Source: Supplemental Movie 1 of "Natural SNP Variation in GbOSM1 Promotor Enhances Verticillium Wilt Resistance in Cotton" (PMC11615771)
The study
The authors study GbOSM1, an osmotin (pathogenesis-related protein 5 group) from the cotton Gossypium barbadense, and its role in the response to the soil-borne fungus Verticillium dahliae (Vd). Part of the work asks where the protein is in plant cells, using GFP fusions expressed transiently in Nicotiana benthamiana leaves by Agrobacterium infiltration.

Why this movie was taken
It is one of a pair (Movies 1 and 2) of live observations of GbOSM1-GFP related to Vd infection. The caption gives no details; whether this one is the uninfected or the Vd-infected leaf is not stated. Single panel, confocal, leaf epidermis. Green is most likely GbOSM1-GFP. Red is probably a co-expressed RFP marker; the paper used tonoplast, plasma membrane and peroxisome markers, and which one is used here is not stated. 72 frames; no clock or scale bar is visible in the frames shown, and frame interval and scale are not given.

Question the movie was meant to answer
How does the GbOSM1-GFP signal behave over time inside living leaf cells, and does this differ with and without Vd?

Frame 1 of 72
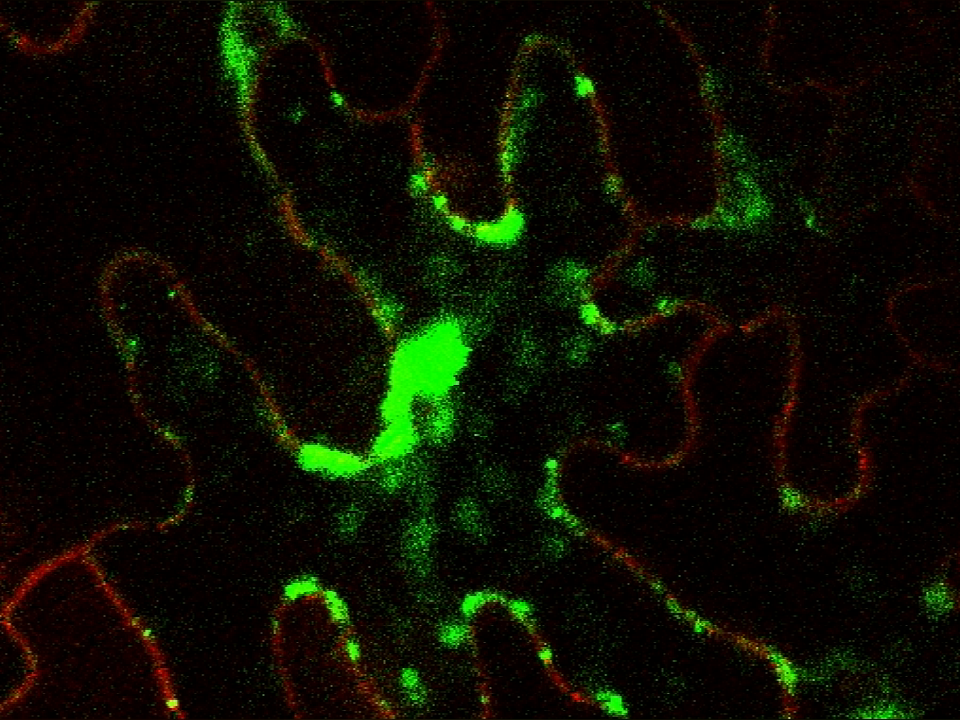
These are leaf epidermal pavement cells, whose interlocking lobes surround a huge central vacuole that presses the cytoplasm into a thin layer against the wall. In living cells, actin and myosin normally stream organelles through this layer and along strands crossing the vacuole. Osmotins are PR-5 defence proteins; other family members enter the ER and are then secreted or sorted to the vacuole, and several can permeabilise fungal membranes. The movie asks where GbOSM1-GFP resides, whether it moves, and, with its companion, whether Vd changes this.

At the start, GbOSM1-GFP is unevenly distributed in one large, strongly expressing cell. A saturated mass lies against its side wall, smaller deposits and puncta gather at lobe tips and bends, and weak, diffuse patches lie across the interior. The mass could be thick, possibly perinuclear, cytoplasm, ER-rich material or an overexpression aggregate; the patches are probably cytoplasm partly out of focus. The co-expressed marker traces the cell edges as a thin line, fitting plasma membrane or tonoplast, which are too close together here to separate. Much of the interior is dim, so GbOSM1-GFP does not evenly fill the vacuole, although acidity could quench GFP there. No fungal hyphae are identifiable, which leaves infection status open, and one frame cannot show movement.

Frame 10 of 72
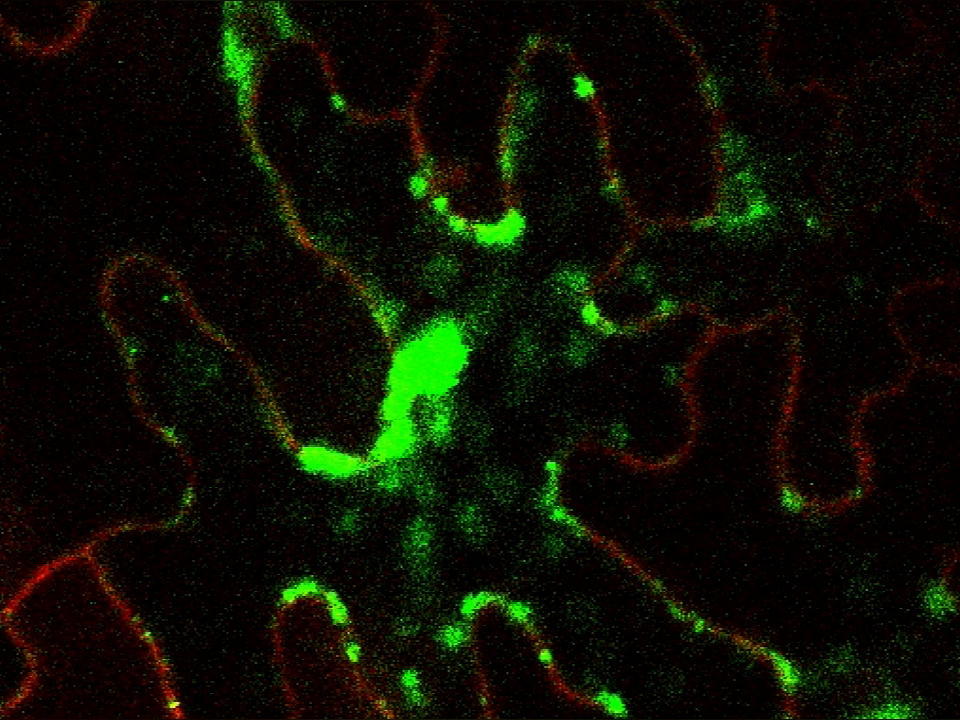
GbOSM1-GFP is essentially held in place over this interval. The saturated mass keeps its outline, including the small GFP-poor hollow on its inner side. The deposits lining the lobe bends stay where they were, and no punctum can be followed travelling along the cortex or between deposits. Small brightness changes and slight shifts, such as in the faint puncta of the left-hand lobe, are within frame-to-frame noise.

The diffuse interior patches also persist at the same sites. That makes freely streaming cytoplasm a weaker explanation for them, and favours out-of-focus deposits or cytoplasm anchored near the cell's upper or lower face. In healthy Nicotiana epidermis, Golgi bodies and ER can move micrometres per second, so this stillness could mean that the labelled material is tethered or aggregated, or that streaming is slow. With the frame interval unknown, it may equally be that very little time has passed. The hollow is probably an organelle or vacuolar pocket that excludes the fusion.

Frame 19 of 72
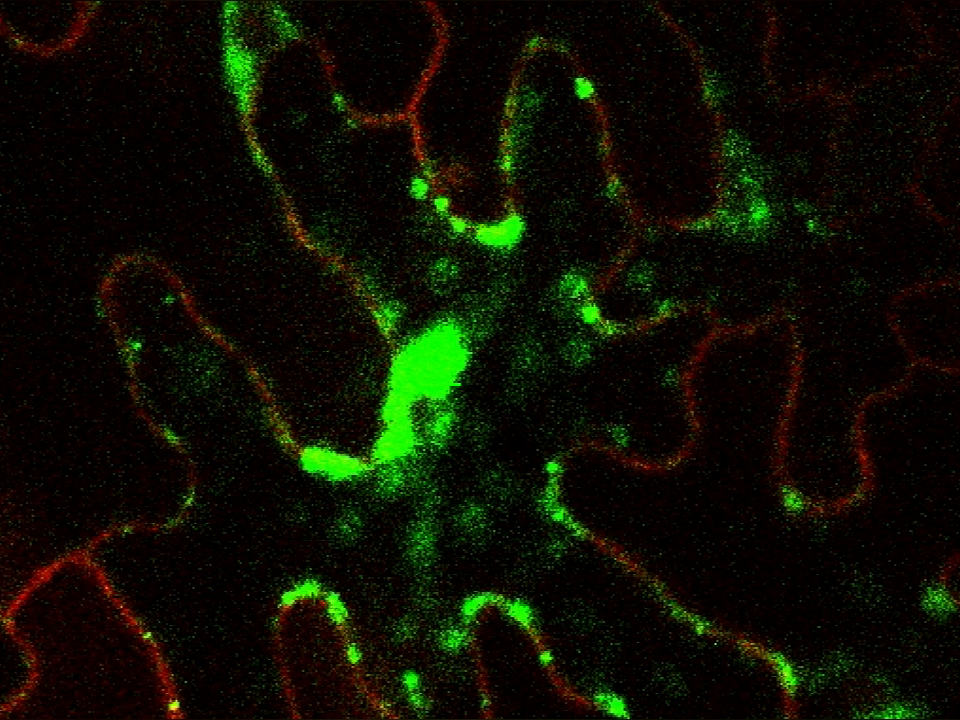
GbOSM1-GFP remains anchored, with no directed transport visible over this second interval. The large mass, its GFP-poor hollow and the caps on the lobe bends all hold position. The row of puncta beside the upper cap also keeps its order and spacing, so these are discrete, stable bodies rather than a passing stream of Golgi or vesicles. Tethering at the cortex or aggregation of overexpressed protein would both explain this, but so would a short recording time.

The change is subtle: the puncta stand out more clearly from the cap, while the diffuse GFP along the neighbouring lobe wall thins. Slight focal drift is the simplest explanation, though slow rearrangement of cortical cytoplasm is possible. Some interior patches now look rounded with dimmer centres, perhaps cytoplasm or ER wrapped around plastids or other organelles. The marker still traces continuous cell outlines, so the cells show no sign of plasmolysis or collapse.

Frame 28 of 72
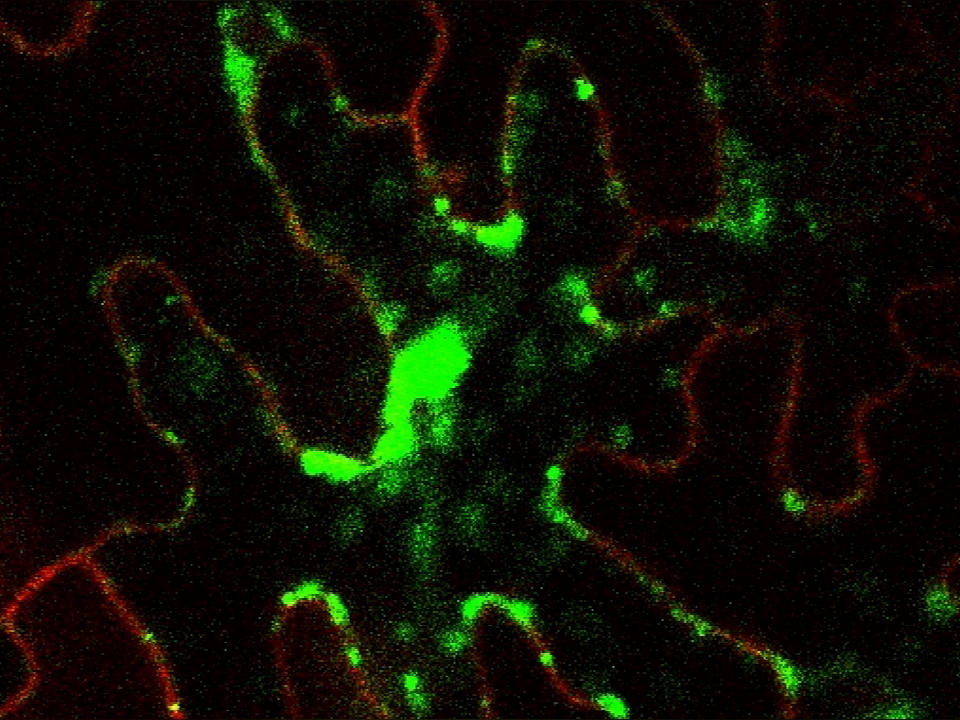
One GbOSM1-GFP body has now come free from the row beside the upper cap, the first clear sign that some of the labelled material is mobile. The outermost punctum stays put until frame 25. Over the next three frames it slides about its own width away from the wall into the cell interior, broadening and dimming at least sixfold as it goes, while its neighbours and the cap stay bright. Focal drift or bleaching should have affected them all, so a local cause is more likely.

The steps between bright punctum and faint patch can be followed frame by frame, so the two are very probably the same body. It was released from the cortex and is now partly out of focus, or more spread out. It may have been drawn along by actin–myosin or streaming cytoplasm, which the movie does not report.

This qualifies my earlier reading of the row as stable bodies: at least one was only temporarily held. The large mass, its hollow and the lobe-bend caps remain anchored, so mobile and static material apparently coexist in this cell.

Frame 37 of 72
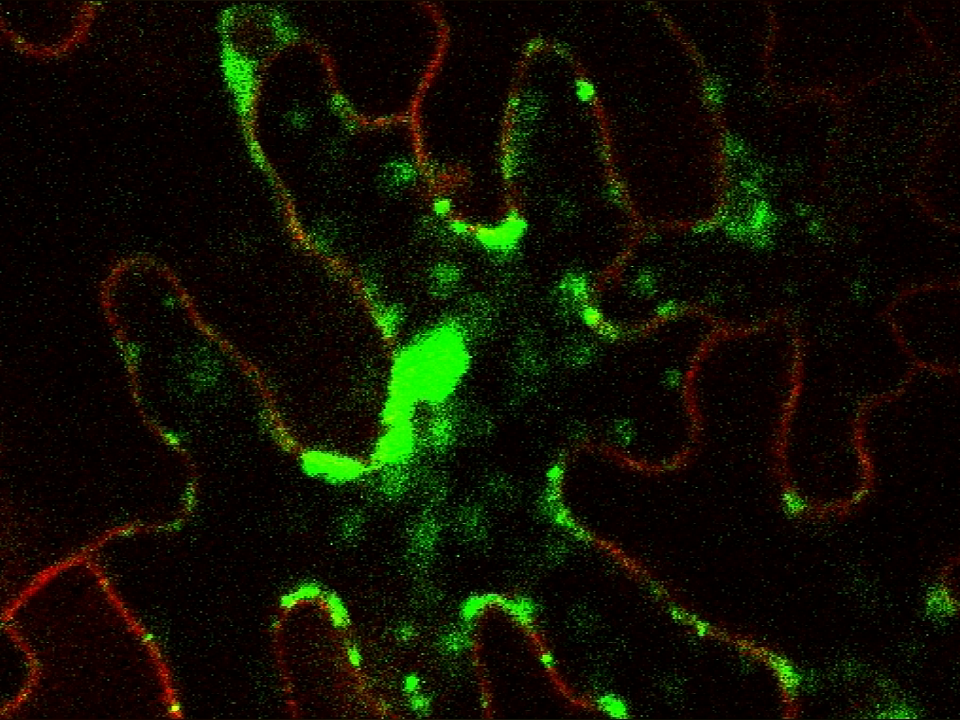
The GbOSM1-GFP body released from the row of puncta now returns to the cortex while most of the labelled material stays anchored. It holds still as a faint patch for the first few frames. From about frame 31 it brightens roughly threefold, becomes more compact and shifts by about its own width toward the neighbouring wall, where it still lies at the end of the interval. It settles farther from the cap than its original site, which stays empty, so this is not a simple return to the same anchor. It is probably an organelle or pocket of cytoplasm coming back into focus, perhaps moved by actin–myosin. A short displacement followed by a stop resembles a local reposition more than sustained streaming.

In the upper-left lobe, GFP surrounds a large, round, dim body that has been there since the start; its far rim is seen better now mainly because the field has drifted to include it. The body is about twice as wide as the other rounded bodies, so it could be the nucleus wrapped in ER-rich cytoplasm, or a vacuolar pocket. Beside it, GFP is thinning along the upper side wall and building up in a wedge just below, a slow local shift of cytoplasm or of focus. The large mass, its hollow and the lobe-bend caps hold position, and the marker outlines stay intact, so nothing suggests cell collapse.

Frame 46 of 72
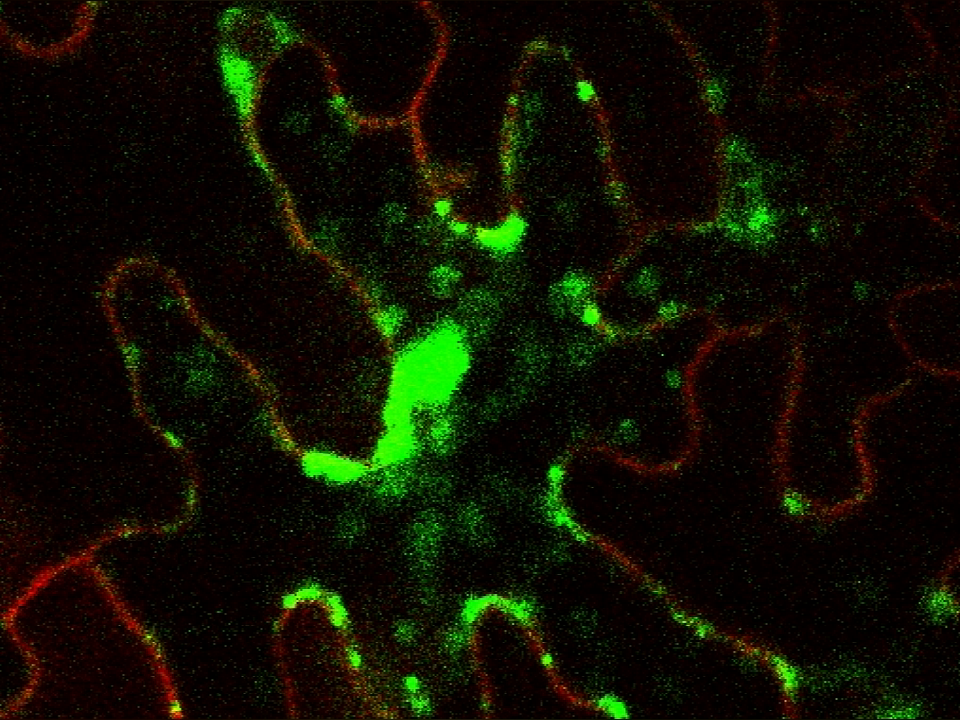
The mobile GbOSM1-GFP body near the upper cap does not stay at the wall. It withdraws by roughly its own width in the first few frames, then keeps going, passing the two puncta that remain on the inner side of the row. By the end it has travelled about twice its width toward the main body of the cell, and its peak brightness has more than halved. So it makes short excursions to and from the cortex. That suits an organelle or pocket of cytoplasm loosely held in the cortical layer and intermittently moved by actin–myosin or local flow, rather than delivery to the plasma membrane or vacuole. The fading probably means it partly left focus.

Elsewhere, a diffuse patch of GFP beside the upper end of the large mass becomes brighter, so cytoplasm may be gathering there too. Two other rounded bodies, one below the cap and one beside the neighbouring wall bend, look slightly more compact but keep their sites, so this could be minor focal change. The large mass, its hollow and the lobe-bend caps still do not move. Labelled material remains split between an anchored majority and a few locally mobile bodies. The marker outlines remain continuous, with no sign of collapse.

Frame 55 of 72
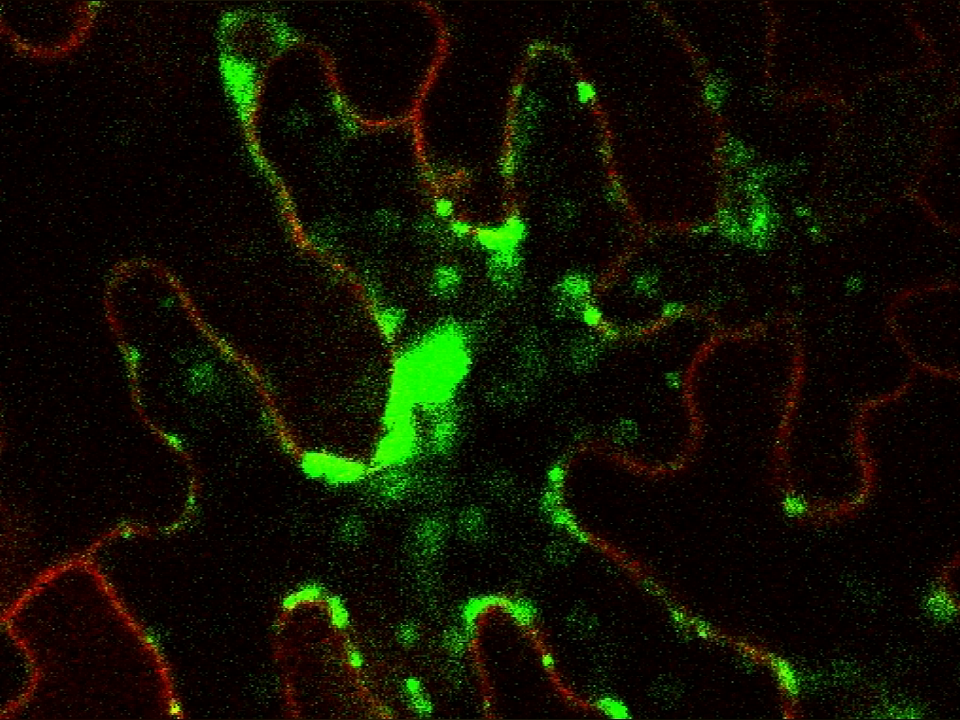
A second, loosely held GbOSM1-GFP body has now travelled across the cortex and docked against the upper cap, the clearest directed movement so far. It starts as the diffuse patch beside the upper end of the large mass and barely moves at first. From about frame 47 it shifts by roughly its own width toward the cap, makes contact at frames 52–53 and stays, becoming more compact and giving the cap an inward-facing tail. The haze it occupied near the mass thins, which supports relocation over simple focal drift. It is not the body released earlier from the row of puncta: that one is still visible at the same time on the far side of the puncta, faint and almost still.

Actin–myosin or a local cytoplasmic flow probably carried it, so such excursions can end in capture at a lobe bend. The caps may therefore be places where cytoplasm or ER-rich material collects. Contact is not proof of fusion, since the body could lie at a slightly different depth, and nothing here shows secretion.

In the left-hand lobe, a broad, faint GFP patch condenses into a smaller, brighter body at the same site, through local gathering of material or a rise into focus. The round body below the cap, the mass and the other lobe-bend caps hold their sites.

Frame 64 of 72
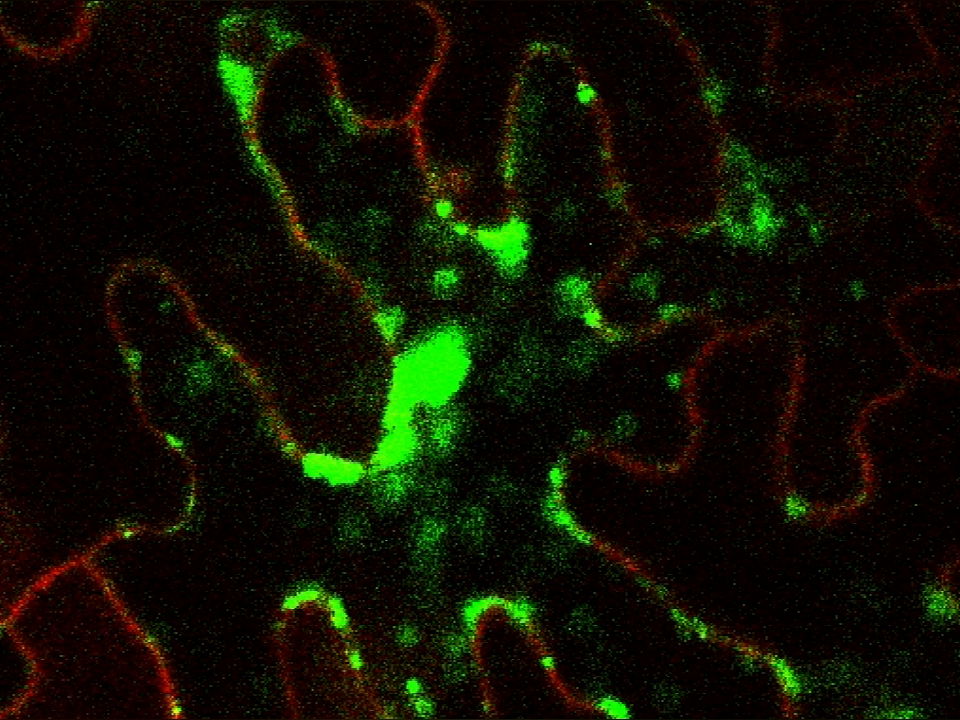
The GbOSM1-GFP body that docked at the upper cap stays there and is drawn in further. Its inward-facing tail remains distinct for most of the interval, then shortens and brightens late on, until body and cap form one broad, compact deposit. This supports capture at the lobe bend over a chance overlap in passing, probably by cytoplasm or ER-rich material coalescing at the cortex. True membrane fusion is still unproven, because a small rise into focus would look similar.

Farther off, beyond the neighbouring lobes, a loose mesh of GFP keeps its place but changes its strands and dots. That could be ER or cortical cytoplasm remodelling, although the signal there is weak and noisy.

The large mass, its hollow, the round body below the cap and the other lobe-bend caps do not move. Mobility therefore remains local, with no visible filling of the vacuole or spread along the marker-lined cell edge, and the cell outlines stay intact.

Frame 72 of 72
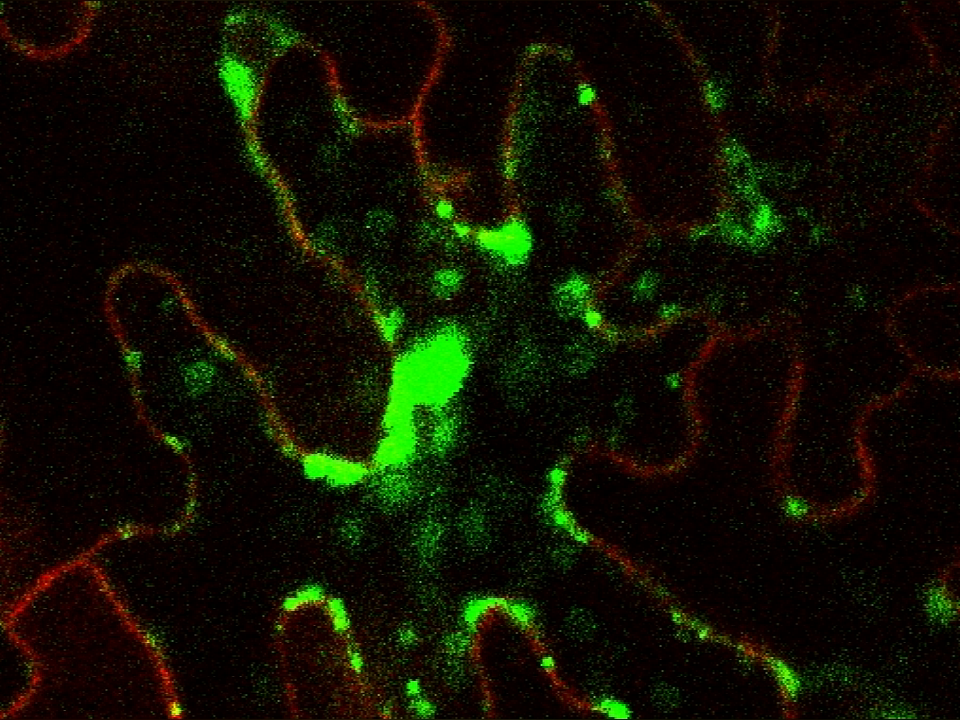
The captured GbOSM1-GFP body is now fully incorporated into the upper cap. Its remaining inward bulge withdraws early in the interval, and the cap then keeps a smooth, rounded outline to the end. That persistence favours coalescence of cytoplasm or ER-rich material over chance overlap, though membrane fusion remains unproven.

Near the right-hand wall bend, a faint round body drifts a little less than its own width away from the wall and dims, probably nudged by cytoplasmic flow while leaving focus. Several other rounded bodies, including one in the left-hand lobe, show dimmer centres, fitting cytoplasm or ER around an organelle, but a small focal change could also reveal this. The distant mesh keeps remodelling.

The large mass and most lobe-bend deposits never moved. Beneath the brief excursions runs a slower change: since the start, the round body below the cap and the one in the left-hand lobe have each become more than twice as bright without leaving their sites, while a deposit beside one of the lower caps has faded by more than a third. Opposite trends in one cell fit gradual local redistribution, but slow focal drift could produce both. Over the whole movie, GbOSM1-GFP was mainly anchored, with local mobility and no visible vacuolar filling or secretion. Whether Vd alters this cannot be judged from this movie alone.

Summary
GbOSM1-GFP occupies the thin layer of cortical cytoplasm that the vacuole presses against the walls of a strongly expressing pavement cell. From frame 1 to frame 72 (interval unknown), most of it stayed anchored in the saturated mass with its GFP-poor hollow, the deposits at lobe bends and many rounded bodies. ER-rich cytoplasm or overexpression aggregates could both explain this.

Two bodies moved locally. One, a punctum beside the upper cap, came free of the wall in frames 25–28, sliding about its own width into the cell while fading. It returned to the wall at a new site by frame 37, moved about twice its width back past the remaining puncta by 46, and stayed there, faint, to the end. A second body left the upper end of the mass after frame 46, touched the cap at frames 52–53 and had merged into a broader deposit by about frame 66. The two were visible at the same time, so they are separate.

More slowly, several rounded bodies brightened in place (two of them more than twofold) and one deposit faded by more than a third, through redistribution or slow focal drift. Cell outlines stayed intact.

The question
This movie answers the question partly. In this leaf, GbOSM1-GFP was mainly static and cortical, with brief, short-range movement and coalescence (frames 25 to 46 for the released punctum, 46 to 72 for docking and merging). I saw no sustained streaming, vacuolar filling or visible secretion, although acidic quenching could hide GFP in the vacuole or wall.

The marker's continuous outline argues against a peroxisome marker, but plasma membrane and tonoplast cannot be separated here, so GFP along the edge cannot be assigned to either.

In the companion movie, GbOSM1-GFP follows the marker-lined edges as a more continuous band: about 63% of its brightest GFP lies on the strongest marker signal, against about 37% here. That is one field each, with unknown scale, expression level and possibly different markers. The effect of Vd is still not answered, because neither movie is labelled as infected, no hyphae are identifiable here, and matched replicates with timing are needed.

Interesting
1. The brightest deposits repeatedly cap the tips of neighbouring lobes, where the expressing cell is indented (all frames). In other work, local microtubule assembly is promoted at such indentations (PMC10225270), so microtubules might anchor ER or cytoplasm there; thicker cytoplasm is a simpler alternative. The pattern is fairly clear, the cause a guess. Test with ER and microtubule markers, oryzalin, and free GFP.

2. Many rounded bodies have dimmer centres, clearest in frames 55 and 72. GbOSM1-GFP could surround plastids or small vacuolar pockets, or lie on their membranes; the larger one in the upper-left lobe, present from frame 1, could be the nucleus. Confidence is moderate, since focus may have changed. Test with z-stacks, chlorophyll autofluorescence, a nuclear stain and a separate tonoplast marker.

3. Labelled material merges with the upper cap (frames 46 to 72), while the large mass barely changes. The cap may be fluid and the mass a solid aggregate. Confidence is low. Test with FRAP on both, lower expression, and latrunculin to see whether capture needs actin.

